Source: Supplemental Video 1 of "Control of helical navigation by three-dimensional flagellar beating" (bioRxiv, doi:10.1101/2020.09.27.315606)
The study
The authors combine high-speed imaging and micromanipulation of live Chlamydomonas reinhardtii, a single-celled alga (about 10 µm) that swims with two flagella, with a three-bead hydrodynamic model, to ask how flagellar beating relates to the cell's swimming path and its steering to light.

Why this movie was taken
It documents the flagellar beat of live cells. A cell is held by suction on a glass micropipette so the body cannot move, and is repositioned so the flagella are seen from directly above (the anterior pole). The eyespot is used to tell the cis flagellum (nearest the eyespot) from the trans. High-speed recording was at 3000 frames per second. The movie opens with a colour view of a cell on a pipette and ends with a dark panel with red signal, a cyan mark, and a white dial with a red dot. Red is probably optical-flow or phase-averaged flagellar motion and the dial probably beat phase; neither is labelled. No clock or scale bar is seen in the two frames checked; many frames are repeats.

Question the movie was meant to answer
Seen from the anterior pole, how do the two flagella move over a beat cycle?

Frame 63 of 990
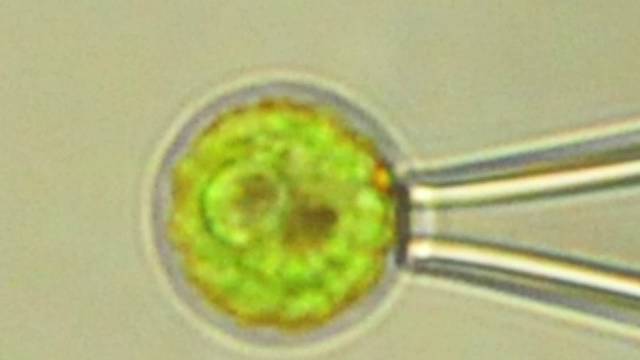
This Chlamydomonas cell is a single swimmer whose two anterior flagella are driven by dynein motors sliding microtubule doublets. In free cells they typically beat in a breaststroke at about 50 Hz. A small component of the beat out of the plane is thought to spin the body about its long axis, so the eyespot sweeps the surroundings for light. Photoreceptors over the eyespot trigger calcium changes that affect the cis flagellum (nearest the eyespot) and the trans flagellum differently, which steers the cell. The experiment asks how each flagellum moves in three dimensions, which a view down onto the anterior pole can reveal and a side view largely hides.

The cell is now held by suction at its flank, so flagellar forces cannot swim or spin it freely. It looks intact: the chlorophyll-filled chloroplast fills most of the body, and the outline is smooth and nearly circular, as expected if we look along the long axis. The carotenoid-rich eyespot sits at the cell edge just beside the pipette mouth, giving the landmark for naming cis and trans. The ringed body inside is probably the pyrenoid in its starch sheath, though the nucleus is possible. Neither flagellum is resolved here, so this frame says nothing yet about beating.

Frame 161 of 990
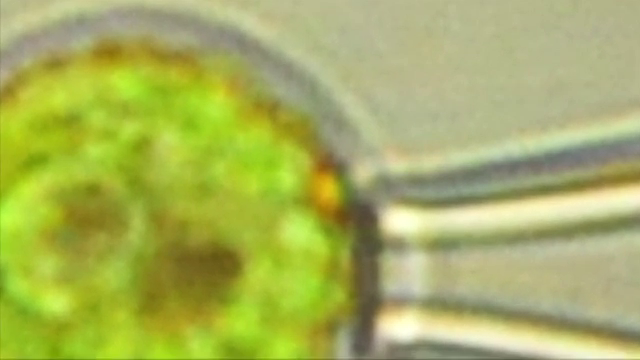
The cell itself does not visibly change: the view only enlarges toward the eyespot, whose carotenoid granules stay at the chloroplast's outer edge beside the pipette mouth. The eyespot and internal bodies keep their places relative to the pipette, so there is no sign of the body turning in its grip, though this may be a still image.

The eyespot works as a landmark because its place is built into the cytoskeleton. In other work on Chlamydomonas, it is positioned along a microtubule rootlet of the daughter basal body, offset roughly 45° from the plane of the flagella. The flagellum nearer to it, the cis, therefore grows from the younger basal body. The carotenoid layers reflect and screen light for channelrhodopsins in the overlying membrane, making light detection directional. Neither flagellum is resolved, so cis and trans cannot yet be assigned to actual flagella here.

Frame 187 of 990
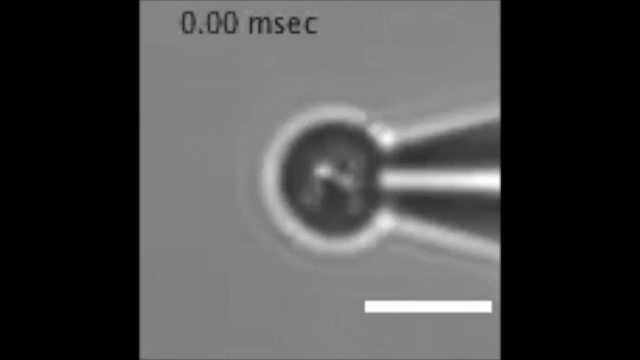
The cell is now at the start of a recording fast enough to follow its flagellar motors: the clock reads 0.00 ms, so no beating has been shown yet. At 3000 frames per second, a typical 50 Hz beat of about 20 ms would be sampled roughly 60 times. That is enough to separate the power stroke, when dynein-driven sliding sweeps an extended flagellum backward, from the recovery stroke, when a bend travels toward the tip and draws it forward close to the body.

The body is still gripped at its flank and nearly circular, about 9 µm across, consistent with a view along its long axis. No flagellum extends away from the cell. A small bump at the cell edge beside the pipette, with a fainter dark mark opposite it, is probably where each folded flagellum crosses the focal plane, which would place this moment in the recovery stroke. The small bright structures in the middle of the body could lie near the flagellar bases or be internal granules. Without pigment colour the eyespot is not identifiable, so cis and trans still rest on the earlier view, if this is the same cell.

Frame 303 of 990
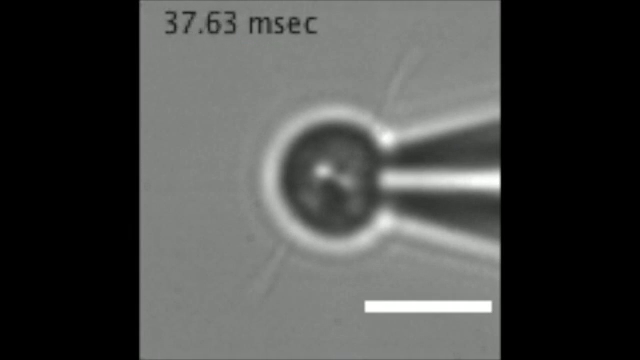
Both flagella are beating in near synchrony, as in a breaststroke, and run through the same postures about every 16 ms (some 60 Hz). A compact spot appears at the cell edge on each side near 12 ms and again near 29 ms. It stays there for about 5 ms, then runs outward (18.65 ms) and draws out into a thin shaft, extended from opposite sides of the body by about 21 ms and again at 37.63 ms. The spots are probably bent stretches crossing the focal plane as dyneins carry the recovery bend toward the tip, and the shafts are the flagella unfolded for the next power stroke.

Each shaft then straightens, darkens and blurs (about 7-11 and 24-28 ms) before giving way to an edge spot, suggesting that the power stroke carries it toward the posterior and out of the focal plane. The body and its internal bright structures stay put, so the pipette resists the flagellar forces.

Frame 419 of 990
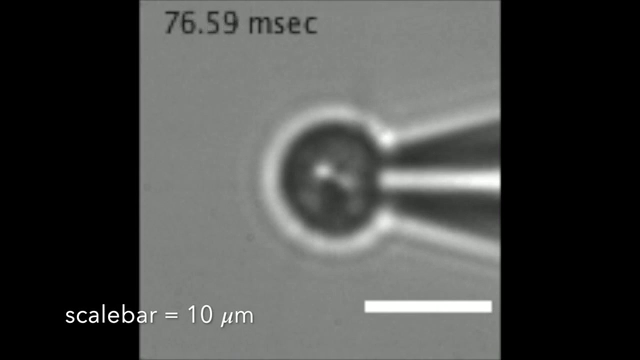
The flagella keep a steady beat, and their sweep has a sideways component. The fully extended posture at 37.63 ms returns near 54 ms and at 70.60 ms, and the faint, blurred one at 43.62 ms returns near 60 ms and now at 76.59 ms. Edge spots start on both sides near 45 and 61 ms, so the roughly 16 ms period continues with no slip in synchrony.

Within each beat the flagella extend, turn faint and dark as the power stroke probably carries them posteriorly out of focus, collapse to spots against the body (45-50 ms and 63.60 ms), then show as spots farther out (50.62 ms), as expected when the recovery stroke folds and re-extends them. Some 2-3 ms after each edge spot, a smaller spot appears close to the anterior pole on each side, probably the basal part lifting forward.

Between extended and faint phases, the visible shafts turn some 15° counterclockwise around the body on both sides, making the beat rotationally symmetric; they return clockwise during recovery. If the counterclockwise turn accompanies the power stroke, its reaction would turn a free cell clockwise seen from the front, matching the known spin of swimming Chlamydomonas [PMC7616094]. The pipette holds this cell still.

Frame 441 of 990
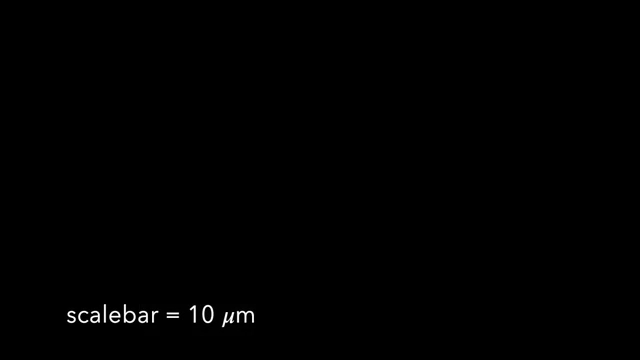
The flagella go through what is probably the recovery stroke. After the faint phase, a small spot is present on each side of the body from about 77 ms, one beside the pipette and one diagonally opposite. Both stay close to the cell edge for about 5 ms, then lie roughly a third farther from the anterior pole by 82.58 ms, a shift of about 2 µm in the last millisecond or so. This repeats the order seen in the preceding beats and their timing, since the edge spots return one period of about 16 ms after those that began near 61 ms.

Each spot is probably a bent stretch of flagellum crossing the focal plane as dyneins propagate the bend toward the tip. Keeping the flagellum folded near the body reduces drag, so the recovery stroke undoes only part of the power stroke's thrust. The near-simultaneous appearance on both sides fits the synchronous breaststroke. The recording then ends, so the dark frame shows nothing about the cell.

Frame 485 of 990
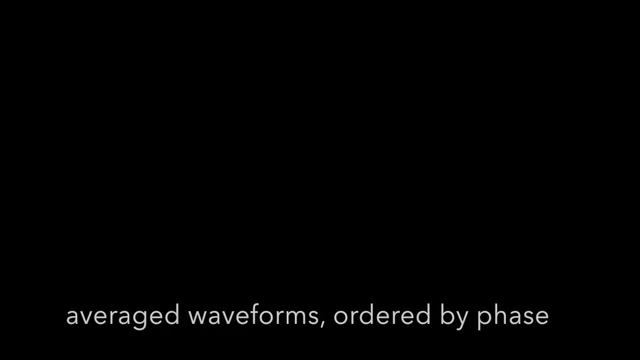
No cell is in view, so the flagella show nothing new here; the caption says that averaged waveforms, ordered by phase, come next. Such averaging works because a flagellum is a self-sustained oscillator: its dyneins and the bending axoneme feed back on each other, so nearly the same shapes recur each beat, in line with the postures seen returning roughly every 16 ms.

Pooling many beats at matched phase should bring out stages that were faint in single beats, especially the sideways part of the sweep. It also smooths away beat-to-beat variation, including any brief slips in synchrony between cis and trans, which other work has reported in Chlamydomonas [PMC3973360]. What follows should therefore be read as a typical cycle rather than as one continuous beat in real time.

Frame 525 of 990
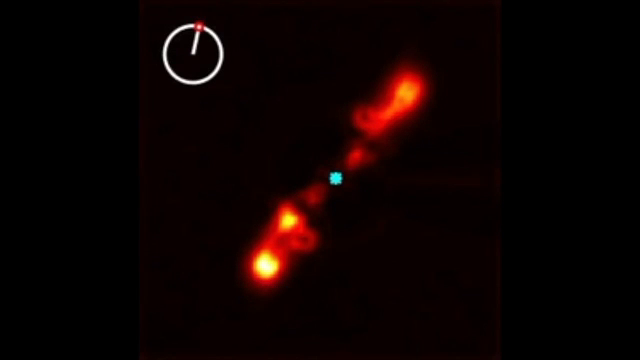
At this one phase, both flagella reach outward from opposite sides of the anterior pole in a single, nearly straight line, so the averaged cycle keeps them in step. The mark between them probably sits near the flagellar bases. The phase dial stays fixed, so no part of the stroke has played yet. The held body has nearly vanished, as expected if the signal, which is unlabelled, isolates what changes over a beat. It is weak near the bases and strongest farther out, consistent with anchored bases and faster outer segments, though focus also matters.

Each flagellum has a hooked or looped part on its counterclockwise side, perhaps a bend or a defocus ring. That makes the pair look rotationally symmetric, as in the recorded beats. In other work, the two basal bodies are likewise arranged with 180° rotational symmetry, which lets sideways forces add into a torque that spins the cell. One flagellum is brighter, but that could be tilt, and cis and trans remain unassigned.

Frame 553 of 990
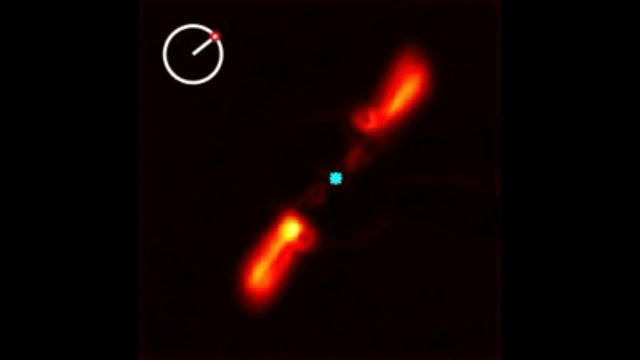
Both flagella unfold farther from the body, probably finishing the recovery stroke and entering the power stroke. The dial advances by one step of about a tenth of a turn, which would be some 1.7 ms if it marks beat phase and the 16 ms period holds, although the best-matching postures in the recording lie only about 1 ms or less apart. Over that step each distal part changes from a compact bright end into a long shaft reaching roughly a tenth farther out. The flagella need not lengthen: as dynein-driven sliding straightens the bend, an outer segment that pointed partly along the viewing axis would swing into the focal plane.

The matching change on opposite sides fits their near synchrony. Each outer end also shifts a few degrees counterclockwise, so the sideways motion I linked to the power stroke may already begin during extension. The hooked part draws closer to the shaft, most clearly in the flagellum farther from the pipette, while the signal near the bases dims, through slower movement or loss of focus.

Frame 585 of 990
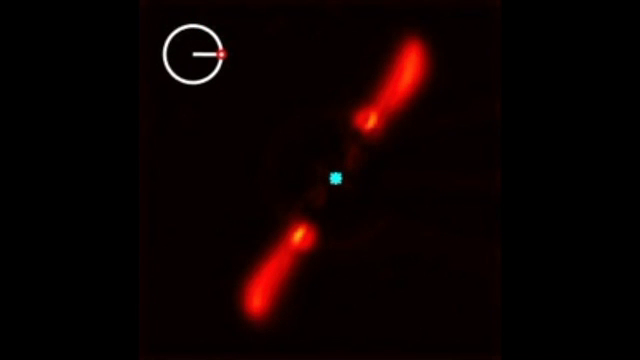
The flagella are probably nearing full extension, with the power stroke beginning as the bend straightens. Over another phase step of about a tenth of a turn (again some 1.7 ms by the dial, or just over 1 ms between matching postures in the recording), both outer ends reach slightly less than a tenth farther from the anterior pole, so the extension continues on both sides in step.

The inner ends of the shafts swing counterclockwise onto the ring-like parts, which stay nearly fixed. An offset hook thus becomes an aligned bright spot, most clearly in the flagellum farther from the pipette. This suggests that the outer part had been returning on the clockwise side of the more basal part and now comes into line with it. Such a lateral offset means the beat is not confined to one plane, as needed to spin a free cell. The mechanism is probably dynein activity that twists the bend as well as propagating it.

The signal drops by about a third in the flagellum farther from the pipette but only by about a tenth in the other, so slower motion around stroke reversal is not clearly shared by both; focus could also differ between them.

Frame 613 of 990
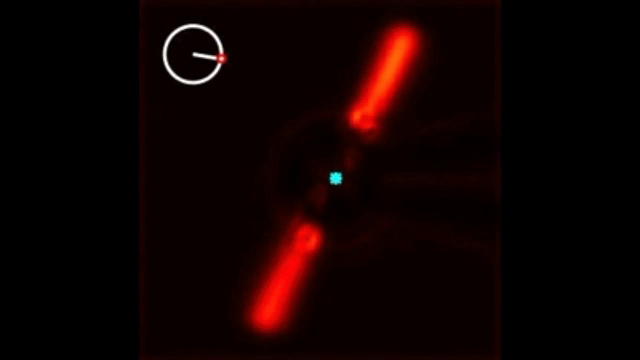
Both flagella have straightened and are swinging sideways together, as expected early in the power stroke, when dynein-driven sliding drives an extended flagellum through the water. The curve in the outer part is gone, the outer ends reach only about 5% farther from the anterior pole, and each shifts some 6° counterclockwise. At about 13 µm, this reach is close to the full flagellar length measured in other work [13.5 µm, PMC7616094], so the flagella probably now lie almost in the focal plane. The inner ends now follow, so extension is giving way to rotation of the whole visible shaft about the pole. Because the two sweeps go the same way around, their sideways forces would add to a torque that the pipette opposes.

The dial advances only about a fortieth of a turn, which would be 0.4 ms, but in the recording the same two postures lie about 3 ms apart. The dial therefore does not give even time here, and the sweep is not unusually fast. The shafts brighten again, which would fit a brief slowing at stroke reversal, but focus or display scaling could also explain it, since the body outline brightens slightly too. The aligned spots became small rings, so they may be partly defocus rather than true bends.

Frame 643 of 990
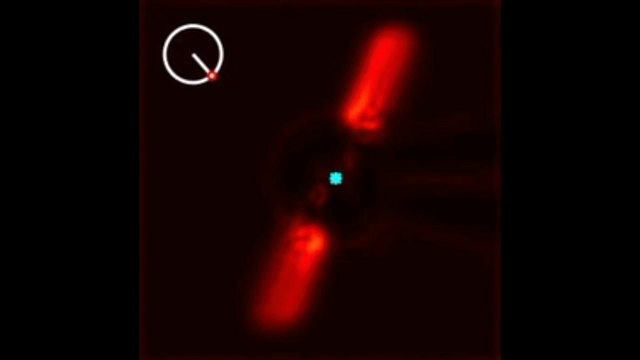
The flagella are probably moving deeper into the power stroke, with their outer parts leaving the focal plane as dyneins sweep each shaft posteriorly. Over about a tenth of a turn on the dial (some 1.7 ms, if the period holds), both shafts broaden and dim outward, while their inner ends stay brighter. The visible reach also shrinks by about 4-5%, as foreshortening would produce when a still straight flagellum swings away from the viewer. Averaging beats with slightly different postures could add to the broadening.

The outer ends shift only some 3-4° further counterclockwise, less than in the step before, so most of the motion may now be along the viewing axis, with the sideways component persisting in the same sense on both sides. The flagellum farther from the pipette dims more, which a slight body tilt could explain without any real cis-trans difference.

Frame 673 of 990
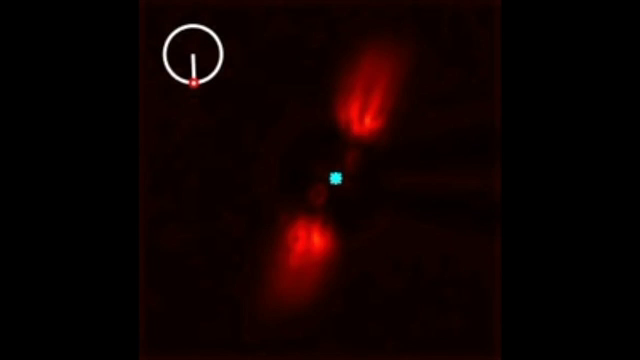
The flagella are probably well into the power stroke, with dynein-driven sliding carrying their outer parts posteriorly, behind the body's front. Over about a ninth of a turn on the dial (some 1.8 ms, if the period holds), the outer halves fade strongly and the visible reach shrinks by about a quarter. The remaining signal gathers near the cell edge and extends slightly closer to the anterior pole. A flagellum tilting away from the viewer would do this, leaving mainly its more basal part near focus, although slower motion could also weaken an optical-flow signal.

The direction around the pole changes only slightly, so the sideways sweep seems to be slowing while motion along the viewing axis dominates. Each inner end now spreads into diverging streaks. One flagellum cannot split, so these are probably defocus fringes or slightly different postures averaged together. The flagellum nearer the pipette now fades too, so the earlier difference may have been a small lag or body tilt.

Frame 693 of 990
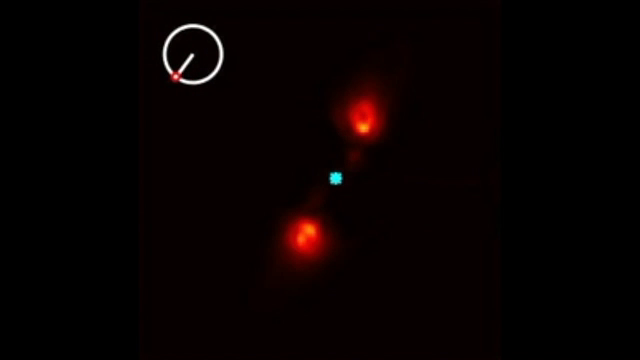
Both flagella are probably finishing the power stroke and just turning into the recovery stroke. Over about a tenth of a turn on the dial (some 1.7 ms, if the period holds), the long outer streaks disappear except for faint haze, leaving one compact spot per side, near the former inner ends. A flagellum swept back alongside the body would point almost along the viewing axis and appear end-on as a spot. A sharp bend crossing the focal plane, as dynein activity switches between sets of doublets, would look similar. My earlier reading of such spots as recovery stroke may therefore have included this turnaround.

The spots already lie some 4-5° clockwise of the preceding streaks on both sides, so the counterclockwise sweep has ended and the sideways motion is reversing. Both sides collapse together, consistent with synchrony. The body and pipette background fades as the spots brighten, so display rescaling may explain the brightening rather than faster motion.

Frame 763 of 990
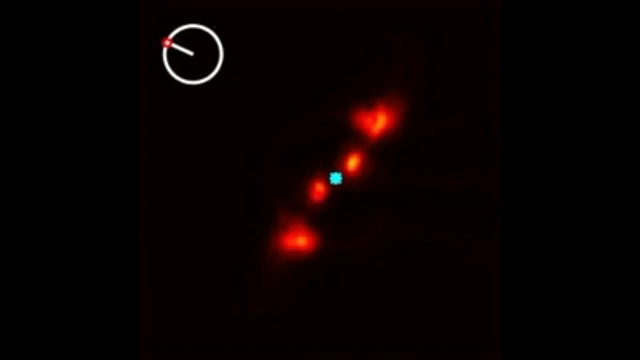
Both flagella are probably in the early recovery stroke, with new bends forming near their bases. Over about a fifth of a turn on the dial (some 3.5 ms, if the period holds), faint basal signal strengthens into a distinct spot close to the anterior pole on each side. Each outer spot persists, broadens sideways and shifts outward. A folded flagellum crossing the focal plane twice would give this pair: once in its basal part as that lifts forward, and again in the outer part still being drawn up.

The spots also continue to shift clockwise, the outer ones by roughly 5-10°, undoing the power stroke's sideways sweep. The tilted path is therefore likely a loop. In a free cell this return should give a smaller opposing torque, because a folded flagellum meets less drag, leaving net spin. The basal spot of the flagellum nearer the pipette brightens earlier, as it did by up to about 1 ms in the recorded beats. The edge spot showed no such lead, so this could be a small lag or tilt rather than a cis-trans difference.

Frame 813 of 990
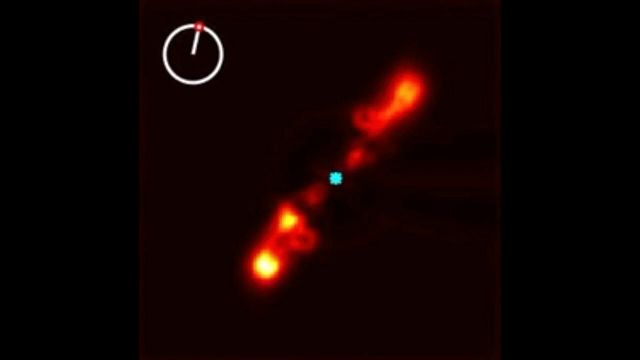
Both flagella are probably in the later recovery stroke, with the folded outer part unrolling outward as dynein activity moves the bend toward the tip. Over about a fifth of a turn on the dial (some 3.5 ms, if the period holds), each outer spot draws out into a shaft ending nearly half as far again from the anterior pole. The first half of that interval brings most of the extension and nearly all of a further clockwise shift, which is about 5° in the flagellum farther from the pipette and only a few degrees in the other. The basal spots brighten and then fade, as expected if the basal parts pass through the focal plane or slow down.

The dial is now back where the averaged cycle opened, and the same posture is shown again, with a ring on the counterclockwise side of each shaft. The unrolling leads into that offset hook by way of extension clockwise of the ring, which strengthens the idea of a looped path: counterclockwise in the power stroke, clockwise in recovery. The flagellum farther from the pipette gains a bright inner spot that the other lacks; tilt or a real waveform difference could explain it.

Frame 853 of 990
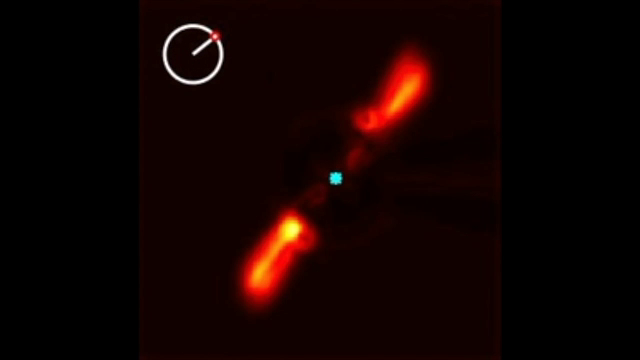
Both flagella are finishing the recovery stroke, as the last of the bend probably runs out toward the tip and leaves each shaft extended for the next power stroke. Over about a tenth of a dial turn (some 1.7 ms, if the period holds), the compact outer spots become long shafts reaching roughly a tenth farther from the anterior pole. Their outer ends shift about 2-3° counterclockwise, so the clockwise return has ended and the path appears to turn before extension is complete. Early extension would let each flagellum meet the water at nearly full reach, where the power stroke gains most thrust and torque.

The basal signal fades on both sides, through slower movement or loss of focus. In the flagellum farther from the pipette, the bright inner spot moves outward against the ring, bringing the offset parts toward alignment.

This repeats the first step of the averaged cycle, closing the loop. The images are the same as on the earlier pass, so the match is a replay and not independent evidence of a regular beat.

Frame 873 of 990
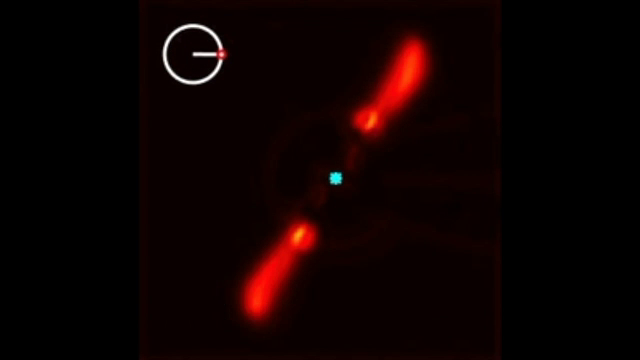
Both flagella are probably reaching full extension and starting the next power stroke, with the sideways sweep now under way along their length. Over about a tenth of a dial turn (some 1.7 ms by the dial, or just over 1 ms between matching postures in the recording), the outer ends extend nearly a tenth farther from the anterior pole and turn about 3° counterclockwise. The inner ends turn more, some 7-8°, in the flagellum farther from the pipette, but only about 3-4° in the other. The faint basal signal shifts the same way by 3-5° on both sides. A power stroke started by dynein-driven bending near the base would turn the inner part first, but only one flagellum shows a clear lead, so this remains tentative.

The bright inner spot merges with the ring, removing the lateral offset. The flagella dim, strongly only on the side farther from the pipette, while the body outline becomes slightly clearer. That is consistent with slower motion at stroke reversal, though defocus remains possible. The images repeat the earlier pass, so they add no independent evidence of regularity.

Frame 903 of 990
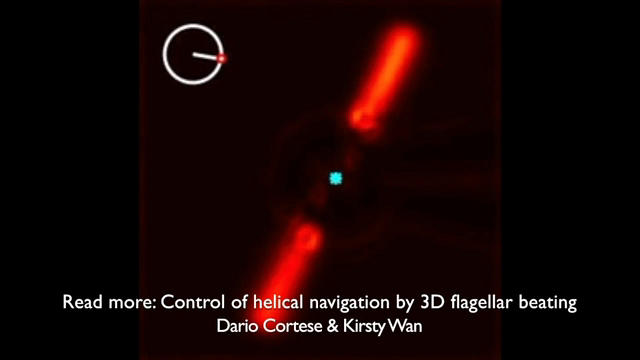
Both flagella are probably passing from full extension into the power stroke, as dynein-driven sliding straightens each shaft and begins sweeping it around the pole. After a hold, the outer curve disappears and the outer ends turn about 6° counterclockwise, reaching only about 5% farther. The inner ends turn by a similar amount, so each shaft now swings as a whole.

This replays the earlier pass. The same unusually small dial step (about a fortieth of a turn) recurs, while in the recording these two postures lie about 3 ms apart, so the step probably comes from how phases were divided and does not show fast motion.

The two sweeps share a rotational sense, so in a free cell they would add to an axial spin. Spin alone would leave the path straight; a helix also needs an off-axis force or torque, perhaps from a cis-trans difference, which this nearly symmetric averaged cycle does not establish.

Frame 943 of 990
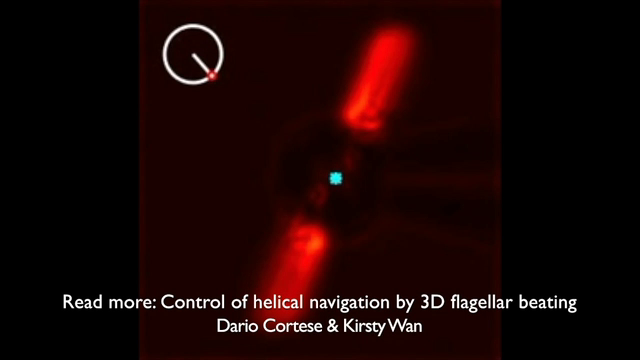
Both flagella are probably moving deeper into the power stroke, as dynein-driven sliding swings their outer parts posteriorly and out of focus. After a hold, one dial step of about a tenth of a turn (some 1.7 ms, if the period holds) broadens and dims both shafts and slightly shortens their visible reach. The outer end nearer the pipette turns only 3-4° counterclockwise, so motion along the viewing axis now probably exceeds the sideways sweep. The background lifts as the shafts dim, so if the display is rescaled, the true loss of signal is larger than it looks.

Each inner end is brightest on the counterclockwise side, the leading side of the sweep, in both flagella. That would fit basal parts leading, although uneven defocus fringes could look similar.

The flagellum farther from the pipette again dims more, but this is a replay of the earlier pass. It therefore cannot tell body tilt from a real cis-trans difference.

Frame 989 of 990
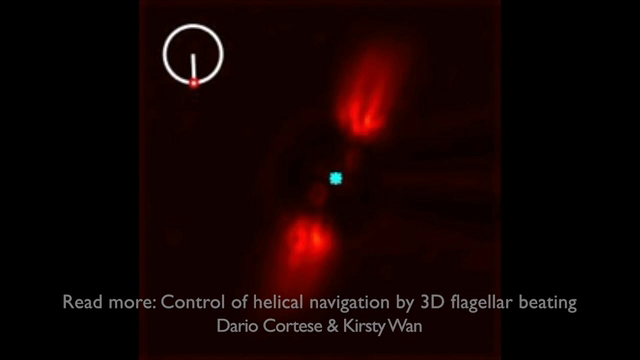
Both flagella are probably well into the power stroke when the movie ends, with dynein-driven sliding carrying their outer parts behind the body's front. In one dial step of about a ninth of a turn (some 1.9 ms, if the period holds), the outer halves fade on both sides, while the remaining signal gathers near the cell edge and reaches slightly closer to the anterior pole. The shafts hardly turn, so motion along the viewing axis dominates. This matches the earlier pass, and the cycle then holds.

In the flagellum nearer the pipette, the brightest inner spot moves to the clockwise side, so the counterclockwise brightness I read as a leading base was more likely a defocus fringe.

Overall, this view supports a synchronous, rotationally symmetric beat with a looped, out-of-plane path that could spin a free cell. Cis and trans remain unassigned, so the movie alone cannot show how their differences steer it.

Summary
Dynein motors bend two flagella anchored at the anterior pole, and near-synchronous strokes normally propel and spin this alga. Suction holds the body still here. In the timed recording (0-82.58 ms), about five beats pass with a period of 16.0-16.5 ms (about 61 Hz) and no slip. In each, spots appear at the cell edge on both sides (near 12, 29, 45, 61 and 77 ms) as the power stroke turns into recovery, stay about 5 ms, run outward and draw out into shafts (37.63 and 70.60 ms), which then sweep counterclockwise and fade (43.62 and 76.59 ms).

The phase-averaged cycle shows the same stages. The flagella extend (frames 525-585), turn counterclockwise while straight (585-613), then broaden and fade as the power stroke probably carries them posteriorly (643-673). They collapse to spots and begin to turn clockwise at turnaround (693), continue clockwise with basal spots appearing (763), and extend again (813). Frames 813-989 replay the first images. Dial steps do not mark even time: the smallest step (585-613) joins postures about 3 ms apart in the recording. The two sweeps share a rotational sense, so in a free cell their torques would add.

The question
Seen from the anterior pole, the two flagella beat nearly in step on opposite sides, with close to 180° rotational symmetry. Each follows a looped, non-planar path. Their outer parts turn about 12° counterclockwise between late recovery (frame 525) and the early power stroke (613), reaching roughly 15-18° by 673, and return clockwise from turnaround through recovery (693-813). The single beats show the same sense. The movie answers this partly. Synchrony and sideways motion are clear. Posterior motion is inferred from fading and shortening (643-693), because one focal plane gives no depth. The averaged signal is unlabelled, averaging hides beat-to-beat changes, and cis and trans are never labelled.

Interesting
1. The eyespot in frame 63 lies roughly 40° clockwise of the later flagellar axis. If this is the same cell in the same grip, the flagellum nearer the pipette is cis, and the eyespot would lead the expected clockwise spin, consistent with the eyespot position and spin described in other work [PMC7616094]. Confidence: low to moderate. Test: image the eyespot and beat together, then release the cell and record its spin.

2. In late recovery (813), the flagellum farther from the pipette, possibly trans, has a bright inner spot the other lacks, and its basal spot appears up to about 1 ms later in the recorded beats. Its bend or timing could differ, but body tilt could explain both. Confidence: low. Test: multi-plane imaging of several cells, each held at several angles.

3. Both sweeps turn the same way around the pole, perhaps because the basal bodies are arranged with 180° rotational symmetry. Confidence: high for the pattern, low for the cause. Test: compare mutants with altered basal body orientation, and dynein mutants, to separate anchoring from motor effects.

